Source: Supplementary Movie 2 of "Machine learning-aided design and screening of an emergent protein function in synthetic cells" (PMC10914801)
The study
The authors use a machine learning model to generate variants of the E. coli protein MinE, which works together with MinD, ATP and lipid membranes. They rank the variants computationally, then test them in cell-mimicking lipid droplets and in E. coli.

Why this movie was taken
It is part of the droplet screen of 48 variants. There are no living cells. One variant, synMinEv4, was made in a cell-free expression system and enclosed in droplets in oil, bounded by POPC/POPG lipid, with 1 µM EGFP-MinD, 2.5 mM ATP and 10 g/L BSA. Green is EGFP-MinD; the MinE variant itself is not labelled. Single panel, confocal microscopy with a 20x objective. Printed clock in mm:ss, from 00:00 to 03:15 over 40 frames (about 5 s apart by the clock; the methods state 10 s intervals for the screen). Scale bar 20 µm.

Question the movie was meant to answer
Where is EGFP-MinD within the droplets in the presence of this variant, and does its distribution change over time?

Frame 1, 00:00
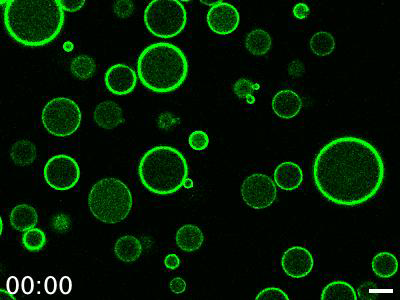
Each droplet is a cell-sized reaction chamber, roughly 10 to 60 µm across, in which EGFP-MinD can move between the lumen and the POPC/POPG lipid boundary. From other work, MinD that binds ATP dimerises and inserts its amphipathic helices into anionic membrane. Wild-type MinE is recruited by this MinD, stimulates its ATPase and releases it; MinD must then exchange nucleotide before rebinding. That cycle of cooperative attachment and MinE-driven release can produce pulsing, pole-to-pole oscillation or travelling waves. The movie asks whether the unlabelled synMinEv4 can drive it too.

At the start, MinD is bound around the whole boundary in many droplets, forming continuous rims around depleted lumens, so it is evidently competent to bind membrane. No droplet shows a clear polar cap. The droplets are not all alike, however: next to strongly rimmed ones, a similarly large droplet keeps much of its MinD in the lumen with only a faint rim. Such neighbours could be at different phases of an unsynchronised pulse, or could hold steady but different MinD-to-MinE ratios; blurred, rimless droplets may simply be sectioned away from their equator. One frame cannot separate these, and only a change within the same droplet would show that synMinEv4 is driving release and rebinding.

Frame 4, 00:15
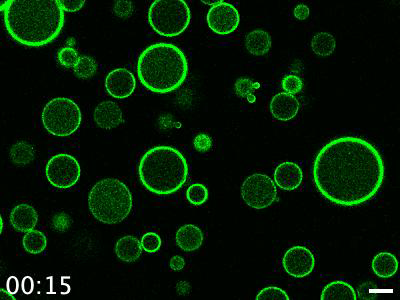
MinD stays bound around the largest droplets: over these 15 s their rims remain continuous and evenly strong, and the similarly large lumen-rich droplet keeps its faint rim. No rim opens a gap or gathers into a cap, so there is no sign yet of a travelling wave or polar oscillation. Attachment and detachment may still be balanced at the molecular level, which a constant rim would hide.

Two mid-sized rimmed droplets toward the left do dim, one by about a quarter. Both shift sideways and their outlines shrink by 3 to 5% as they do, so they are probably moving off their equators rather than shedding MinD.

The apparent lumen-to-rim switches are in small, mobile droplets. One beside a large rimmed droplet first appears as a blurred disc, then as a sharp ring, while another near the centre goes the opposite way; both are probably drifting through the focal plane.

The persistent difference between large neighbours leans toward steady differences in composition rather than unsynchronised phases. But Min oscillations in other reconstituted systems often take a minute or more, so a slow cycle remains possible.

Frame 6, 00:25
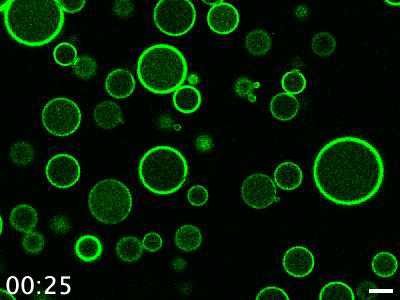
MinD's partition between membrane and lumen still holds in the droplets that stay in place: the largest keep continuous, even rims, and the large lumen-rich droplet keeps its faint one. None gains a cap or gap, so there is still no coordinated release by synMinEv4 within 25 s.

Small droplets account for the apparent changes. One at the lower left goes from barely visible haze to a blurred disc to a thick, bright ring in 10 s, and another settles beside a large rimmed droplet in much the same way. This probably shows already MinD-coated droplets drifting into the focal plane, since a shell cut away from its equator looks broad, rather than fresh binding.

The small droplet beside the central large one is less clear: its rim thins and dims at nearly constant diameter. Some MinD may have left its membrane, but drift past the equator would also dim it. Only the rim's recovery in place, with opposite changes in the lumen, would argue for a cycle.

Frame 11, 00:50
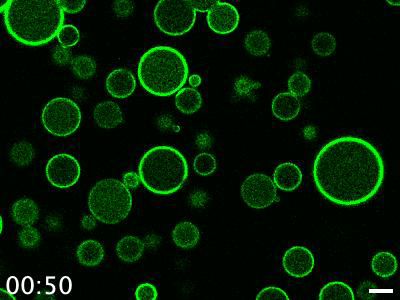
MinD stays evenly around the settled droplets, with no cap or wave by 00:50, and the lumen-rich one keeps its faint rim. The balance is not perfectly fixed, however. In the large upper-central droplet the rim has lost about 15% of its signal since 00:00 while the lumen has brightened by about 30%; the neighbouring central one shifts less. Bleaching alone would not brighten a lumen. A slow net release of MinD is possible, but this droplet also moved slightly early on, so a small change of focus is not excluded.

The small droplet beside the central large one, left unresolved earlier, does not regain its rim. It fades from ring to disc to haze, so drift out of focus now looks likelier than MinD release.

The lower-left droplet looks at first like a release: its thick rim sharpens, then falls to about half by 00:50. But its lumen does not brighten as released MinD would make it, and its outline widens slightly and then shrinks, as expected if its equator crosses the focal plane. Other small droplets repeat parts of this sequence as they move in or out. Rims that look brighter on entry than on exit may reflect refraction through the droplet.

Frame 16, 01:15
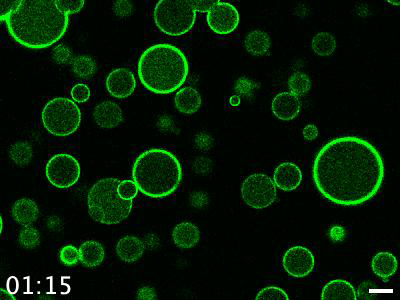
Droplets now join one another, and contact rather than a Min cycle redraws their MinD rims. The small droplet wedged between the lumen-rich droplet and its rimmed neighbour shows a rim by 00:55 that dims by about half by 01:10. Within the next 5 s it jumps about 10 µm into the lumen-rich droplet's outline, its rimmed neighbour shifts with it, and its rim is bright again. Its lumen is darker than the lumen around it, so it seems to dent the larger droplet rather than overlie it. A second small droplet on the other side is drawn in at the same moment. Lipid-coated droplets in oil can exclude the oil between them and share a bilayer (PMC5367087); such adhesion probably pulled this one back into focus.

At the upper-left edge, a small droplet touching the largest rim vanishes at 01:05. That rim dims on the same side and largely recovers by 01:15, as if fusion had added MinD-poor membrane. Where this large droplet meets its neighbours, the contacts carry far less MinD than its free membrane.

Elsewhere rims stay closed without a cap. The droplet beside the far-right large one runs once from blurred disc through bright ring to dim disc, and newcomers at lower left and lower right begin the same sequence, which suggests passage through focus in one direction.

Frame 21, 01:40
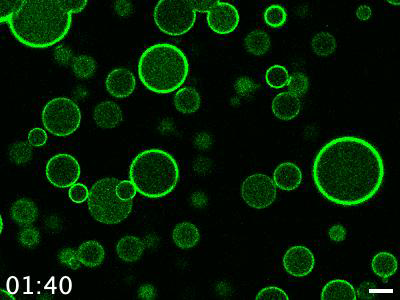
MinD still surrounds the settled droplets evenly at 01:40, with closed rims and no cap or wave over 100 s, and the lumen-rich droplet keeps its faint rim. The slow shift seen earlier continues: since 00:00 the upper-central and central large droplets have lost about 15 to 20% of their rim signal while their lumens have brightened by about 30 to 40%. It runs one way and equally around each rim, unlike a pulse, which would return. The far-right droplet has barely changed.

The small droplets now argue more strongly for transit than for a cycle. Between the lumen-rich droplet and its left neighbour, one emerges from almost nothing to haze, disc, thick ring and thin ring. Release or rebinding only redistributes a droplet's MinD, so it could not make a whole droplet appear. The lower-left and lower-right droplets complete the same one-way sequence, and neither regains its rim. The bright entry and dim exit would fit droplets settling toward the objective, with their upper membrane imaged through their own contents.

The wedged droplet keeps its rim throughout, dimming by about a fifth. Held against its larger partner, it no longer passes out of focus and shows no further loss and return, which weakens the oscillation reading.

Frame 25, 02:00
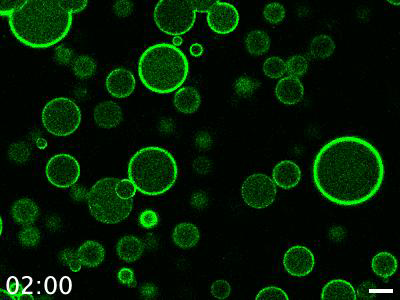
At 02:00 MinD still lines the settled droplets evenly and no cap has formed, but one large droplet shifts its balance noticeably. As the central rimmed droplet moves a little against the wedged one, its rim loses about an eighth of its signal and its lumen brightens by nearly a fifth within 20 s. Its outline hardly changes. Net release could do this, but the coincidence with movement makes a change in the imaged section possible too. The far-right and upper-central droplets stay nearly constant.

The small droplet left of the lumen-rich one now goes from ring to disc to near-invisible haze in 20 s. If MinE had simply released its MinD, the lumen should have brightened; instead the whole droplet fades, so it has probably left the focal plane. The wedged droplet, about the same size but held among its neighbours, keeps its rim, dimming only slightly. Below them, another droplet arrives from haze as a thick, bright shell.

In the upper right, two ringed droplets become dim discs, which alone could pass for release. If droplets are settling, small ones would come to rest with their equators below the plane that cuts large ones, which would explain why persistent discs are mostly small.

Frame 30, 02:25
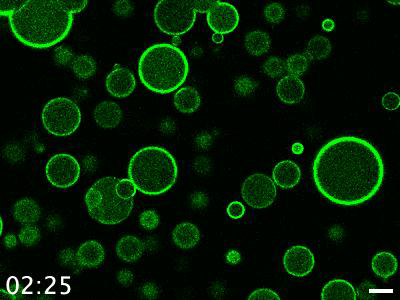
The lumen-rich droplet now takes on another partner. The small droplet that had faded beside it reappears at its edge at 02:05 and by 02:10 lies within its outline, keeping a boundary of its own; the lumen-rich outline widens from about 37.5 to 38.5 µm. The bright patch at its left side is therefore this attached droplet, not a MinD cap, and it persists to 02:25. This repeats the joining seen at 01:15: a dimming droplet regains a boundary only when it moves into contact, so adhesion explains the recovery better than MinD rebinding. Elsewhere the settled droplets keep closed, even rims, and synMinEv4 shows no collective pulse or polar cap.

The thick shell noted below that droplet sharpens into a ring, then loses its rim as its centre brightens. That resembles MinE-driven release, but its outline widens and then narrows, as transit predicts. Newcomers, including one near the far-right pair, are just reaching the ring stage. The two upper-right droplets that became discs have not regained rims, and the wedged droplet keeps its own. Without recovery in place, passage through focus remains likelier than a cycle.

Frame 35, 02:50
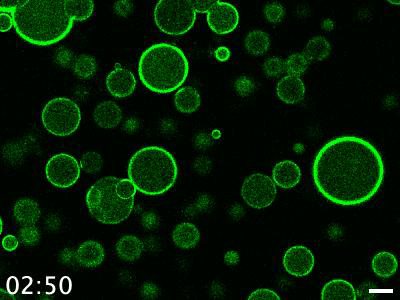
MinD still lines the settled droplets evenly at 02:50: the largest keep closed rims, and the lumen-rich and wedged droplets keep theirs. The droplet joined to the lumen-rich one at its left now forms a lens-shaped compartment with a separate boundary, so the two adhere without visibly mixing. SynMinEv4 drives no collective pulse or cap.

The best cycle mimic is a small droplet between the lumen-rich droplet and its rimmed left neighbour. It emerges from haze, shows a sharp MinD rim around a dark lumen by 02:35, then becomes a dim, filled disc by 02:45. That would pass for MinE-driven release, but its outline grows and then shrinks, and no rim returns.

Timing adds a clue. This droplet, nearly 20 µm wide, shows its ring for about 10 to 15 s, and a mid-sized one at the far right fades within 10 s. The lower-left newcomer, about 13 µm wide, keeps its bright ring from 02:30 to 02:50, and one near 10 µm beside the far-right large droplet stays bright for about half a minute. Heavier, larger droplets should settle through focus faster, as this order suggests, whereas a Min cycle gives no obvious reason for it.

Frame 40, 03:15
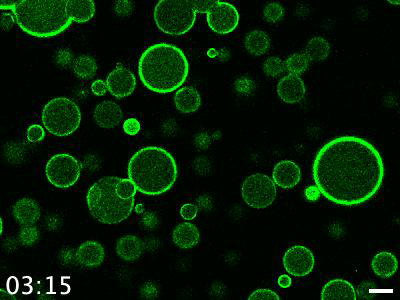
MinD ends the movie still bound evenly around the settled large droplets, but with more of it in the lumen of many. Since 00:00 the central rimmed droplet has lost about 30% of its rim signal and its lumen has brightened by about 60%; the upper-central one has changed by about 20% and 35%, the far-right one very little. The shift is gradual and does not reverse, so it is no oscillation; slow net release and slight sinking could both contribute. The paper's companion movie of an active variant, synMinEv25, looks quite different: whole rims appear and vanish about every 80 s and polar caps alternate about every 70 s, so 195 s would have shown such a cycle here.

The brightest rim belongs to the largest complete droplet, plausibly because a larger volume supplies more MinD per area of membrane. The lumen-rich droplet breaks that trend, so composition probably differs too.

Small droplets keep arriving, several going from haze to ringed shell, while the lower-left newcomer fades to haze. One brightens by 03:00 and then stays a filled disc of constant size; it may have come to rest with its MinD-coated cap in focus, or hold unusually abundant lumenal MinD.

In other droplets, excess wild-type MinE left MinD almost wholly in the lumen (PMC9177070). Persistent rims therefore suggest too little effective MinE: synMinEv4 may bind MinD poorly, stimulate it too weakly or be too scarce. This movie cannot distinguish these.

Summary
Each droplet is a closed, cell-sized chamber in which EGFP-MinD divides between the lumen and the POPC/POPG boundary. In other work, ATP-bound MinD dimers attach cooperatively to anionic membrane, and wild-type MinE releases them by stimulating ATP hydrolysis; repeated cycles make pulses, waves or pole-to-pole oscillations. Here, MinD already coats many droplets evenly at 00:00, so it can bind membrane. Until 03:15 the settled droplets keep these rims, and synMinEv4 drives no visible pulse, cap or wave. In the paper's companion movie an active variant, synMinEv25, makes rims pulse about every 80 s and caps alternate about every 70 s. What does change in many settled droplets is slow and one-way: rims weaken while lumens brighten. Many small droplets appear as haze, become bright shells or rings and fade to discs, probably settling through the focal plane. Droplets also join: at 01:15 and 02:10 fading small droplets move into the outline of a large lumen-rich one and regain sharp boundaries, which is probably adhesion rather than MinD rebinding.

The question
Largely answered. In the settled droplets EGFP-MinD sits mainly and evenly on the boundary, with some in the lumen, and never oscillates. Its distribution is not strictly constant. From 00:00 to 03:15 the central rimmed droplet loses about 30% of its rim signal while its lumen brightens by about 60%; the upper-central one changes by about 20% and 35%, and the far-right one hardly at all. Bleaching alone cannot brighten a lumen. Net release, perhaps as ATP is used up, and slight sinking are both possible. Small moving droplets cannot settle the matter, because passage through focus imitates release. The movie does not show why patterns are absent, and without a MinE-free control it cannot show whether synMinEv4 acts on MinD at all.

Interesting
1. The brightest rim belongs to the largest complete droplet. With equal MinD concentration, a larger volume supplies more MinD per membrane area. I am moderately sure of the trend, less of the cause, because small droplets are often cut off their equator and the brightest rims are saturated. Z-stacks could relate equatorial rim intensity to diameter.

2. One large droplet keeps a faint rim throughout, while its lumen starts fuller than those of its rimmed neighbours; by 03:15 the upper-central lumen nearly matches it. It may contain more active MinE variant, less ATP-bound MinD or different lipid. The difference in rim is clear; the cause is a guess. Tagging the variant, adding a membrane dye and comparing MinE-free droplets would test this, and photobleaching rims would reveal hidden turnover.

3. Contacts between joined droplets carry much less MinD than free membrane, most clearly around the large droplet at the upper-left edge from 01:05. The dimness is clear; whether the shared membrane excludes MinD or is simply tilted to the focal plane is not. When a small droplet vanished against that large one at 01:05, the nearby rim dimmed and largely recovered in about 10 s, which would suit fusion followed by diffusion or rebinding of MinD. A membrane dye in z-stacks would separate adhesion, fusion and focus.

